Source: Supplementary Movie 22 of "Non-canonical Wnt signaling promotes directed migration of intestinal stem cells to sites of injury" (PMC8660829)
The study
The authors image living, dissected intestines of adult female Drosophila ex vivo to see how intestinal stem cells (ISCs) behave after tissue damage, caused by feeding the gut bacterium Ecc15 or by a laser, and which signals affect that behaviour.

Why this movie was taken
It tests the metalloproteinase Mmp1 in enteroendocrine cells (EEs, secretory cells of the gut). Mmp1 activity was inhibited only in EEs, either by overexpressing its inhibitor TIMP or by Mmp1 RNAi; which of the two is shown here is not certain. The fly was infected with Ecc15, for 16 h in the standard protocol, before dissection. One grey-scale panel of the posterior midgut. The bright cells are ISCs, most likely labelled with miranda-GFP, the ISC marker used in the paper's related EE experiments; EEs are not separately marked. Frames are 10 min apart; the printed clock (hours:minutes:seconds) runs from 00:00:00 to 02:40:00. No scale bar; field size not known for this movie.

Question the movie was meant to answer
How do ISCs behave, in shape and position, in an infected gut when Mmp1 is inhibited in EEs?

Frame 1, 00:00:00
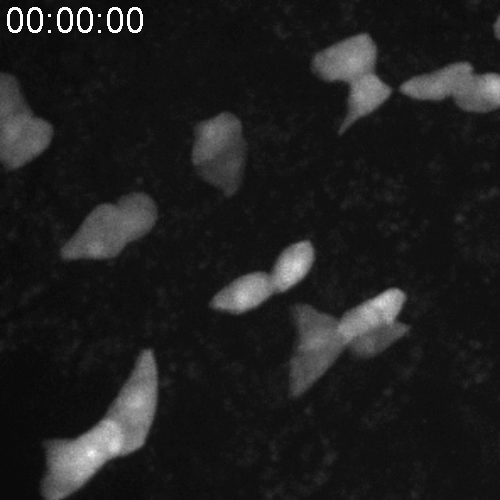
The labelled cells are intestinal stem cells (ISCs), which sit at the base of the midgut epithelium against the basement membrane. Between them, unmarked here, lie the large absorptive enterocytes and scattered hormone-secreting EEs. ISCs normally divide occasionally, renewing themselves and supplying replacements for both cell types. Ecc15 damages enterocytes, and in other work the resulting stress signals drive ISCs into rapid division. This study asks whether damage also makes ISCs change shape and move, and whether EEs help. Mmp1 is a protease that can cut extracellular matrix and surface proteins, so EE-derived Mmp1 could loosen the path or release a cue. If ISCs need it, they should extend few lasting protrusions and stay in place.

At the start, most ISCs are in contact as pairs or small clusters, including two ovoid cells joined end to end near the centre. These are probably sisters from infection-driven divisions, although neighbours could also have met by moving. Partners often differ in brightness, perhaps because one daughter is differentiating and losing the marker, or simply lies at another depth. Several cells are not rounded: one ends in a thin process, and another tapers into a long crescent. Inhibition has therefore not abolished elongated shapes, but only later frames can show whether these tips are exploratory or static.

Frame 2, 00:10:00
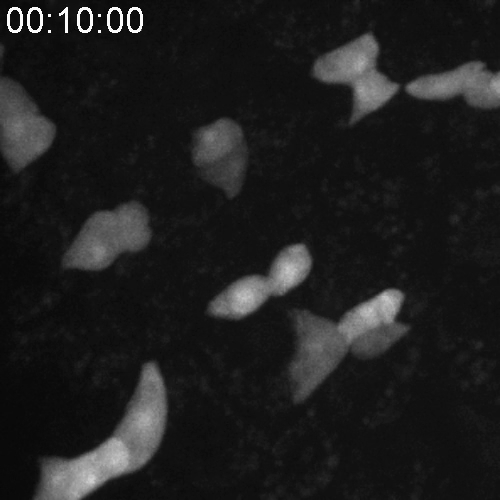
The ISCs mostly hold their places and partners over these ten minutes. The largest displacement is shared rather than individual: the crescent cell and its bright partner shift together, nearby pairs shift less in the same direction, and the trio on the far side of the central pair barely moves. This graded shift suggests the gut wall is stretching or relaxing, probably through its visceral muscle, and carrying its cells along. Migration would more likely change a cell's position relative to its neighbours, and the crescent's tapered end does not clearly advance.

One change looks more local. The ISC with the thin process has drawn it in by roughly a quarter, while its partner stays put. Actomyosin contraction or loss of tip adhesion could cause this, though some tissue strain may contribute. So at least one protrusion is not fixed, but retraction without forward movement does not show migration. No cell divides, and the end-to-end sisters remain joined.

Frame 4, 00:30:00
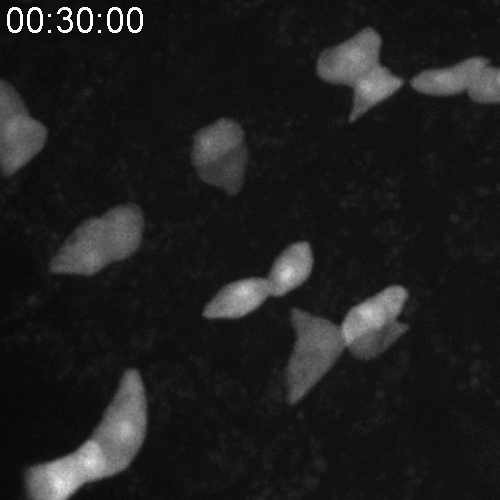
The ISCs still travel mainly with their tissue rather than migrating through it. The crescent cell and its partner shift outward together, fastest in the first ten minutes, with the crescent's length nearly unchanged. The ISCs on the opposite side move slightly the other way, and those near the centre barely shift. This divergence strengthens the case for a stretching gut wall, probably as the visceral muscle relaxes, though uneven settling of the explant could do the same.

A smaller change is local. In the pair between the crescent and the cluster nearest the edge, one cell's pointed end advances before its partner follows, and the cleft between the two becomes shallower. Wall strain may be drawing this pair out, but its uneven timing leaves room for a modest active shape change or closer cell contact.

No ISC divides or separates from its partner, and no long protrusion forms. That fits limited motility under Mmp1 inhibition, but without a control gut here it cannot show the cause.

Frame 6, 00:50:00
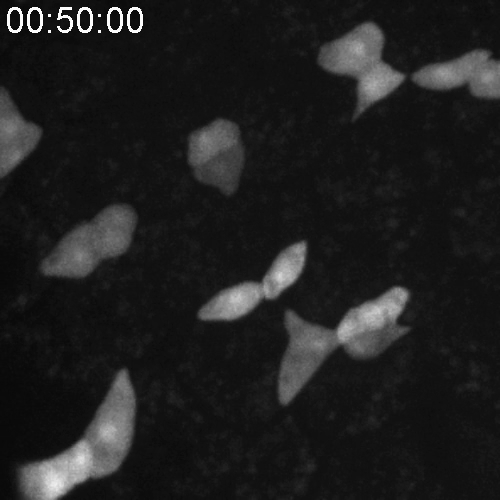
The ISCs are now changing shape in place, on top of the continued slow drift of the stretching wall. In the central pair, the sister facing the trio changes from a plump oval to a slimmer, slightly longer spindle. Its outer tip is already sharp at 40 minutes and stays nearly still while the junction shifts toward the crescent cell. The dim member of the trio becomes more three-pointed as the sides between its corners hollow, mostly in the last ten minutes. Cortical actomyosin tension between adhered corners could produce this, but tissue stretch or a small focus change could also make cells look slimmer.

The pair between the crescent and the cluster nearest the edge has regained a deep cleft without separating, so its earlier flattening was reversible and not lasting closer contact.

ISCs with Mmp1 inhibited in EEs can thus apparently still remodel their outlines, yet none sends out a long protrusion, leaves its partner or divides.

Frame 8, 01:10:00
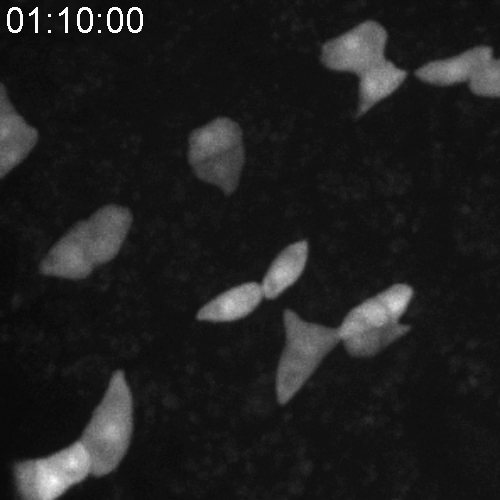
The ISCs stay anchored, and their shape changes remain small and local. In the pair between the crescent and the edge cluster, the cell farther from the edge settles back against its partner, whose pointed tip hardly moves. The pair shortens and its cleft becomes shallow again. Having deepened and now refilled, this cleft probably reflects shifting cortical tension or adhesion between partners rather than steady separation, although tissue compression or a focus change could contribute.

In the trio, the brightest cell's blunt outer end advances slightly while its junction with the three-pointed cell holds. A rounded, brighter body becomes distinct inside it, with a separate bright lobe beyond. This could be a nucleus or an overlapping cell coming into focus; without visible rounding and cleavage, it is not evidence of division.

The central sisters and three-pointed cell largely keep their recent shapes, so these are persistent. The crescent pair and the far cells continue drifting apart slowly, consistent with wall stretch, and no ISC migrates past its neighbours.

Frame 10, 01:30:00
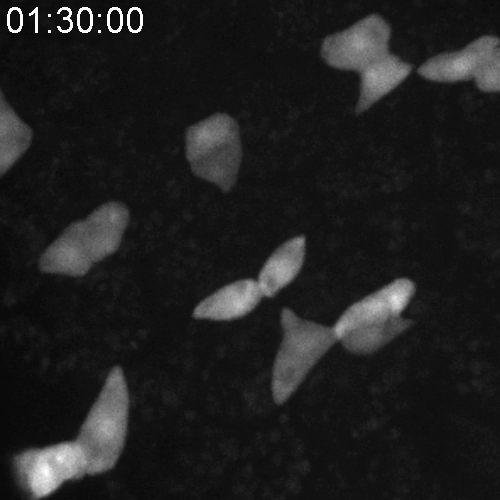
The ISCs remain with their partners while the wall around them keeps deforming, now more slowly. They barely move at first, then in the second ten minutes the cells and the unlabelled tissue between them slide together in nearly the same direction. The distance from the crescent cell to the cells on the opposite side still grows, by about 1.5% over the interval, so the stretch has slowed but not reversed. A slide shared by the whole field fits muscle or explant movement better than migration.

In the trio, the rounded body inside the brightest cell loses its distinct outline without any cleavage, which favours a nucleus or overlapping cell passing through focus over a division. That cell lengthens slightly and stays joined to the three-pointed cell. In the pair opposite the crescent, beside the field's far edge, a pointed corner edges toward the neighbouring ISC and narrows the gap a little. Both changes slightly exceed the overall spreading, so weak active extension is possible, but uneven local strain is an equally good explanation. There is still no long protrusion and no change of neighbours.

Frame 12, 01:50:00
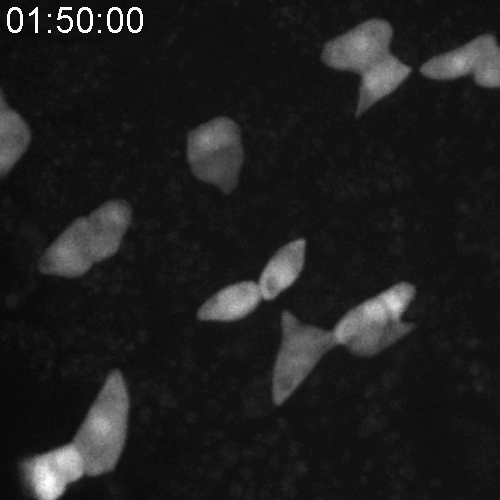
The ISCs still hold their places, and the small shape changes of the last hour are partly reversing rather than building into movement. The wall's stretching has nearly stopped: cells and unlabelled tissue slide together in the first ten minutes, undoing most of the previous shared shift, while the distance across the field stays almost constant. In the central pair, the sister facing the crescent cell draws its outer tip in slightly while the junction with its partner holds, mostly in the first ten minutes, leaving a shorter cell. The bright partner of the crescent also compacts as the crescent's base broadens beside it. Cortical contraction, weakened tip adhesion or a slight recoil of the stretched wall could do this; the shared slide alone could not.

The pair pointing at its neighbour near the far edge gains no ground, and the gap reopens slightly, weakening the case for active extension there. The cleft between the crescent and the edge cluster deepens again, then partly softens, without separation. In the trio, the border between the brightest cell and its dim partner blurs, probably from changing overlap or focus. No ISC visibly divides.

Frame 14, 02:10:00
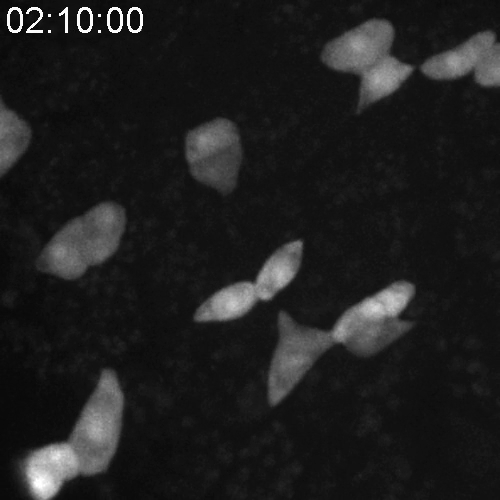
The wall is stretching again and the ISCs ride with it, still without migrating. The crescent cell shifts outward, more in the second ten minutes; the central sisters follow by about half as much, and the cells near the far edge barely move. The three-pointed cell bridges this gradient: its free corners are carried outward while its junction with the brightest cell almost holds, so adhesion there probably resists the strain.

Two pairs shorten within this drift. In the pair between the crescent and the edge cluster, the cell farther from the edge draws back toward its partner, as it did around 70 minutes, and the crescent's bright partner becomes rounder and less lobed. Cortical tension or local compression could do either.

In the trio, the dim cell's border sharpens again and the brightest cell shows two lobes, as it did earlier. Their return favours changing focus on overlapping cells, perhaps one more than I counted, over a new division. No long protrusion forms.

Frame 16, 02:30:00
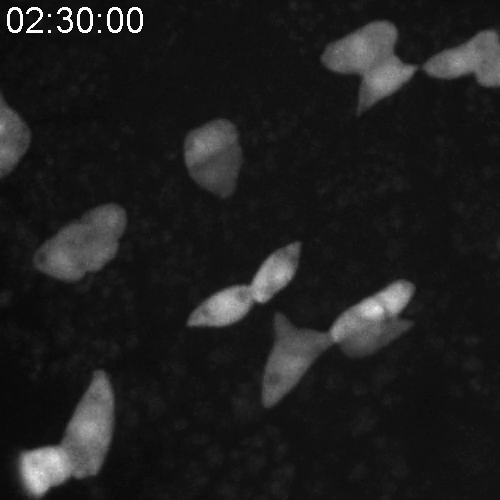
The ISCs stay attached to their partners, and the wall carries them apart again. The crescent cell drifts outward over both steps, most cells near the far edge hardly move, and the central sisters lie between these extremes. Here the strain also reaches into a pair: the outer tip of the sister facing the crescent shifts most, their junction less and the opposite tip least, so the pair lengthens slightly without parting. This graded lengthening fits passive stretch better than a protrusion.

The crescent's bright partner shortens by about a sixth in the first ten minutes and becomes squarer. A notch opens beside the crescent's base, then partly closes, so the two stay joined. Contraction could do this, or two overlapping cells packing together, since the partner contains two bright bodies. Near the far edge, the ISC with the thin process and its neighbour come tip to tip, and by 02:30 a faint labelled bridge spans their gap. This could be contact or just blur between very close tips.

Between the crescent and the edge cluster, one ISC's pointed end turns blunt without clear retreat around a small round unlabelled spot, perhaps a vacuole. In the trio, a compact bright patch persists where the two lobes meet, probably summed signal from two overlapping cells, so my "brightest cell" is probably two, rather than a fresh division. No ISC migrates or extends a long protrusion.

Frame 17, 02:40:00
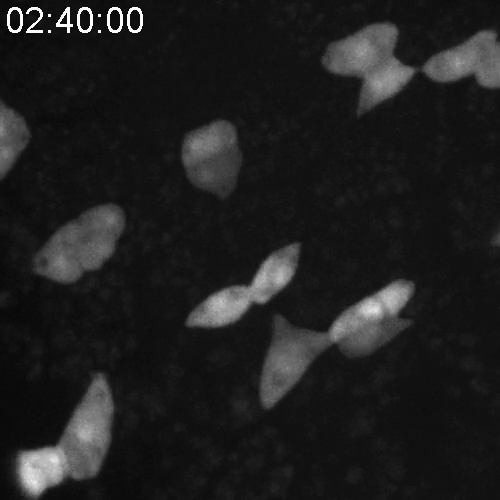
The ISCs end the movie as they have spent it, joined to their partners and carried by the wall. The crescent pair drifts slightly further outward, the central sisters and three-pointed cell shift less, and the trio's far members hold still. The three-pointed cell's side between its free corners smooths a little, probably through strain or tension. A dim tip of labelled cell, barely detectable ten minutes earlier, now reaches in from the field's edge beyond the trio by about a seventh of a central sister's length. The wall there hardly moves, so drift is a poor explanation; it could be a short protrusion or a cell coming into focus, since its body is out of view.

Over 160 minutes, ISCs remodelled their outlines, often reversibly, but none visibly divided, left its partner, passed a neighbour or built a long protrusion. In the paper's infected gut without this inhibition (Supplementary Movie 2), over the same time, some neighbouring ISC nuclei travel about 10 µm in different directions and change partners. The contrast fits EE-derived Mmp1 helping damaged guts mobilise ISCs, perhaps by loosening matrix or releasing a cue. That gut carried different labels, so low motility here cannot be pinned on Mmp1 loss from two movies. The already elongated cells suggest that shaping a cell and moving it are partly separable.

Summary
In the fly midgut, ISCs replace enterocytes lost to damage, and this study asks whether EE-derived Mmp1 helps mobilise them. Here, after Ecc15 infection with Mmp1 inhibited in EEs, ISCs stayed in pairs or small clusters throughout 160 minutes. Within ten minutes one ISC shortened its thin process. The crescent cell and its partner drifted outward while cells opposite moved slightly the other way, so their separation grew by about 17%, nearly three quarters of it in the first 50 minutes. Stretching then slowed, paused between 90 and 110 minutes and resumed weakly; a slide of the whole field around 90 minutes was mostly undone by 100. The unlabelled tissue between the ISCs moved much as they did, so gut-wall stretch explains most of the displacement, probably through muscle relaxation or explant settling.

The central pair also lengthened by about 17%, along nearly the same axis as the wall, so much of this is probably passive. Other changes were more local: one central sister slimmed into a pointed spindle by 60 minutes and later partly refilled, the three-pointed cell developed hollower sides, and clefts deepened and filled again. Actomyosin tension and adhesion could do this, although strain and focus contribute. No ISC visibly divided, separated from its partner or built a long protrusion.

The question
With Mmp1 inhibited in EEs, ISCs remained largely in place relative to their neighbours while making modest shape changes, some reversible. Comparing 00:00, 01:30 and 02:40 shows the same partnerships and no neighbour exchange; 00:00 and 00:10 show the process shortening. Elongated cells were present from the start, so inhibition did not leave every ISC rounded.

The movie answers the descriptive question fairly clearly for this small field, but the causal one only partly. Low motility is what an Mmp1 requirement predicts, and in the paper's infected gut without inhibition (Supplementary Movie 2) some neighbouring ISC nuclei move about 10 µm apart or together and regroup over the same time. That gut carries different labels and is not a matched control. Ten-minute sampling could miss brief protrusions, and tissue drift prevents excluding slight migration.

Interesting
1. The crescent's bright partner shortens by about a third from 00:00 to 02:40, partly in one step between 02:10 and 02:20, while the crescent keeps its length. It contains two bright bodies that draw closer, so it may be two overlapping cells packing together, or one cell contracting, losing adhesion or tilting in depth. I am confident of the shortening, not its cause; three-dimensional imaging with a nuclear marker and myosin and integrin reporters could test it.

2. Two ISCs near the far edge, separated by a small gap at 00:00, end tip to tip, with a faint labelled bridge at 02:30 and 02:40 after the gap narrowed, reopened and narrowed again. This could be contact-seeking or strain bringing them together. My confidence in true contact is moderate to low, because blur between close tips looks similar; membrane labelling, fast imaging and tracking of unlabelled neighbours would help.

3. One isolated pair keeps a bright and a dim partner from 00:00 to 02:40, although their border blurs at times. They may be an ISC and a differentiating daughter, or cells at different depths. The difference is clear, its meaning uncertain; a Notch reporter with Delta staining and lineage tracing would distinguish these.

